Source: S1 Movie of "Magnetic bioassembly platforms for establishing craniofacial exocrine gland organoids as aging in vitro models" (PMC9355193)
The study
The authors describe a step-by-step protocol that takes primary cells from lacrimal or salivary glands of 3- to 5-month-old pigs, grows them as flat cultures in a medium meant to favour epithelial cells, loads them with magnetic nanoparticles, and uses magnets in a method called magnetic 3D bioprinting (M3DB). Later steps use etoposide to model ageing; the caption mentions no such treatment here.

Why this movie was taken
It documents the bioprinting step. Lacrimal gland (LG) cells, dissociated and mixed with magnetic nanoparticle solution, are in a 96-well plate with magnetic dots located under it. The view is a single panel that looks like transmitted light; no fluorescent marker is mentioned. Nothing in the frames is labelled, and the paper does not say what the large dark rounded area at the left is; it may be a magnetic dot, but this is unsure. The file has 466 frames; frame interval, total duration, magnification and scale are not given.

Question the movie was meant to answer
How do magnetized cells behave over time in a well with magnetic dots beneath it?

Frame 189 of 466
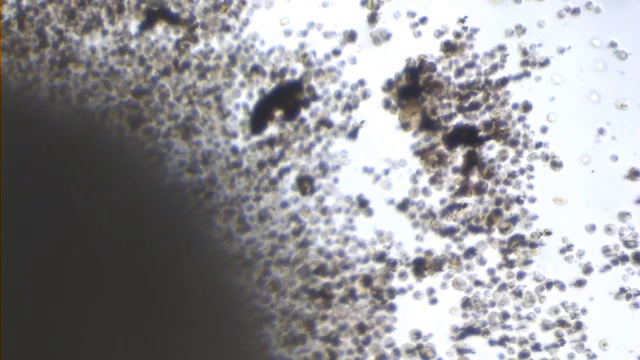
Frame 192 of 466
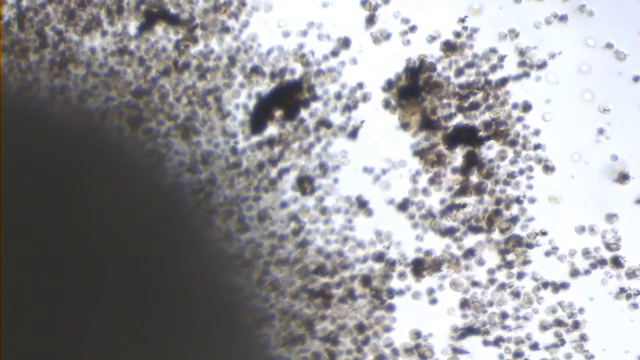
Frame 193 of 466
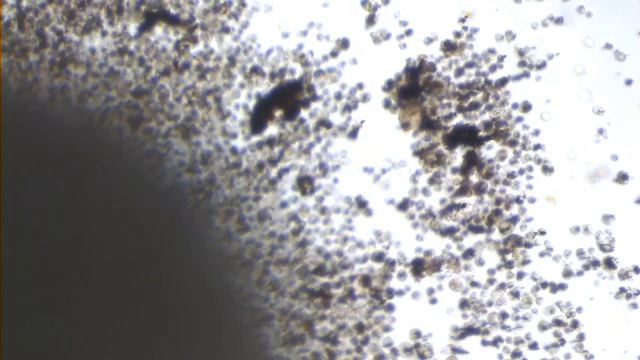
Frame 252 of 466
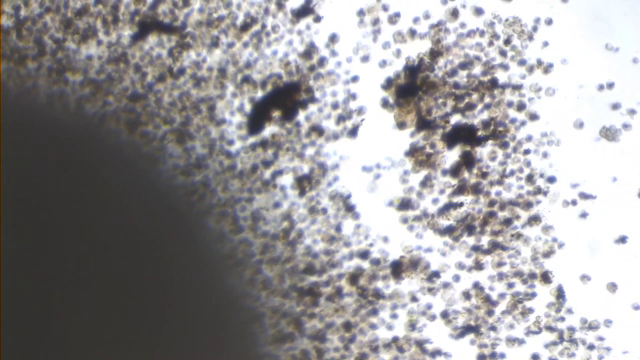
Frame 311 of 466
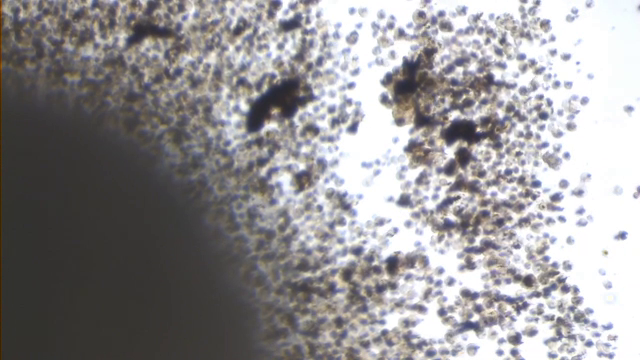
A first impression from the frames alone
Cell-poor wakes of different sizes form on the inward side of held aggregates. Seen: a clearing persists inward of the band while cells pack on its outer side. A smaller pocket opens inward of the granular group around frames 240-280 and stays open, although the crowd there is dense. A bright rim lies inward of the large opaque clump. The notes discuss only the large clearing. Inference: each held object may intercept inward-moving cells, or its magnetization may distort the field so that cells are held on its outer side and steered around. This could leave voids in the final cell mass. Image saturation exaggerates emptiness, and the small pocket could be a clear body acting as a lens.

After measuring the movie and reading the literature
A stalled clump barrier leaves a cell-poor gap
In one well of pig tear-gland cells loaded with magnetic particles and drawn inward, few later cells were tracked past a band of stalled clumps and the space inside it stayed sparse while neighbouring sectors filled; of three reported "wakes" this is the only firm one.

What cannot be tested comes first: there is one well, one barrier, no focal stack, no field map and no replicate. The cause of stalling is therefore inference. Of three reported wakes, one is firm, one is misdescribed and one is not a wake.

Magnetized lacrimal-gland cells move towards the dark rounded area, probably the magnet (inferred). Early on, the zone inside the future band is sparse in all five sectors measured. Clumps then stall, though they still creep, and later arrivals pile onto their outer side. At r=510, tracked crossings before and after frame 120 go from 37 to 12 in the band sectors and from 30 to 48 in the open ones. The contrast holds in seven of seven settings. By the end the zone stays mostly clear in the two most shielded sectors, is intermediate in a third, and is one half to two thirds dark in the open ones. A denser barrier goes with an emptier gap later at two of three thresholds, and not before the barrier is built.

Some results narrow this. Fast or settling cells escape the tracking, so an earlier flux ratio of mine is withdrawn. Cells also drained inward from the gap: 24 tracks crossed r=450 against 6 at r=510. The gap is thus a zone that was not refilled and partly emptied, and it still holds pale blurred cells.

The small pocket beside the granular group is real but opened before the frames given, partly across an exposure step, and lies off the inward line. Cells on its left moved inward faster than cells behind the group at frames 150-190 (11 against 7 tracks), but not significantly at 190-230. A small wake is possible; a clear body is not excluded.

The rim at the opaque clump is as bright along the flanks as inward, and its dark outer side came with it while it travelled. Across other dark objects there was no inward bias, in a weak test.

Contact jamming is favoured. Cells slow rather than speed up near the band, which shows no short-range magnetic pull, but queues and radius confound this.

The source paper does not describe the effect in text, Figs 1, 4 and 5, S1 Fig or the protocol, which only warns against aggregation. Obstacles clogging driven particles into dense and sparse regions is known from simulation (PMC6035199). What is new is the setting. A clump-free suspension, or unmagnetized beads as obstacles, would decide the mechanism.

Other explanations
(a) Magnetized clumps distort the field, holding or steering cells (about 20% as main cause; not separable here). For: elongated chains in the band. Against: among inward-moving cells in the band sectors, speed falls rather than rises close to the dark band (frames 60-120: 3.29 px/frame at 50-90 px, 0.65 within 8 px; n=819 velocity samples), so no short-range pull is seen. This is confounded by queued cells and by radius, so it does not refute the rival. A field map or unmagnetized obstacles would be needed.
(b) Uneven arrival or magnet geometry (about 15%). For: cells also collect at r 510-600 in open sectors, and incomplete tracking means supply per sector cannot be measured. Against: band sectors received crossings before the band thickened (37) and lost them after (12).
(c) Saturation: cannot explain the large clearing (three thresholds; tracks). It exaggerates the pocket.
(d) Clear body at the pocket: not excluded; needs a focal stack, which cannot be run. Before the exposure step the pocket p90 was no brighter than the clearing (about 214-238 v 243-255 in red and green), weakly against a lens.
(e) Opaque clump: steric exclusion of about one cell width plus clump shape; favoured.

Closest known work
Nearest opened: PMC6035199 (passages), a simulation of driven disks among fixed obstacles that clog over time into dense regions beside low-density ones. Same: held obstacles stop driven particles and leave sparse regions. Left as new: only the setting, magnetized primary cells gathering in a bioprinting well, with one measured shadow.
PMC9503060 (opened, passages): magnetic clusters form chains and deposit unevenly around stent struts. Differs: pumped flow, nanoclusters; no shadow in the passages read.
PMC4568483 (opened, passages): magnetic 3D bioprinting with timed imaging of spheroid contraction; no gathering-stage barrier in the passages read.
PMC9603906 (opened, passages): review of magnetic 3D culture; no transport shadows in the passages read.
PMC11020374 (not opened, listing): magnetic bead chains in a gradient.
PMC12369462 (not opened, listing): dendritic colloidal clogging.

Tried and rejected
Misplaced template for the granular group, redone. Ratio of crossings at r=630 to r=510: withdrawn because tracked flux is not conserved; replaced by before/after crossings of r=510. Inward-wake rule over all dark objects: no effect, low power. Rim as inward wake: rejected. Pocket opening at frames 240-280: rejected. Approach speed as a test of magnetic pull: inconclusive, confounded. Wake length against obstacle width: not possible with one firm wake. Focal stacks, beads and replicate wells: cannot be run.

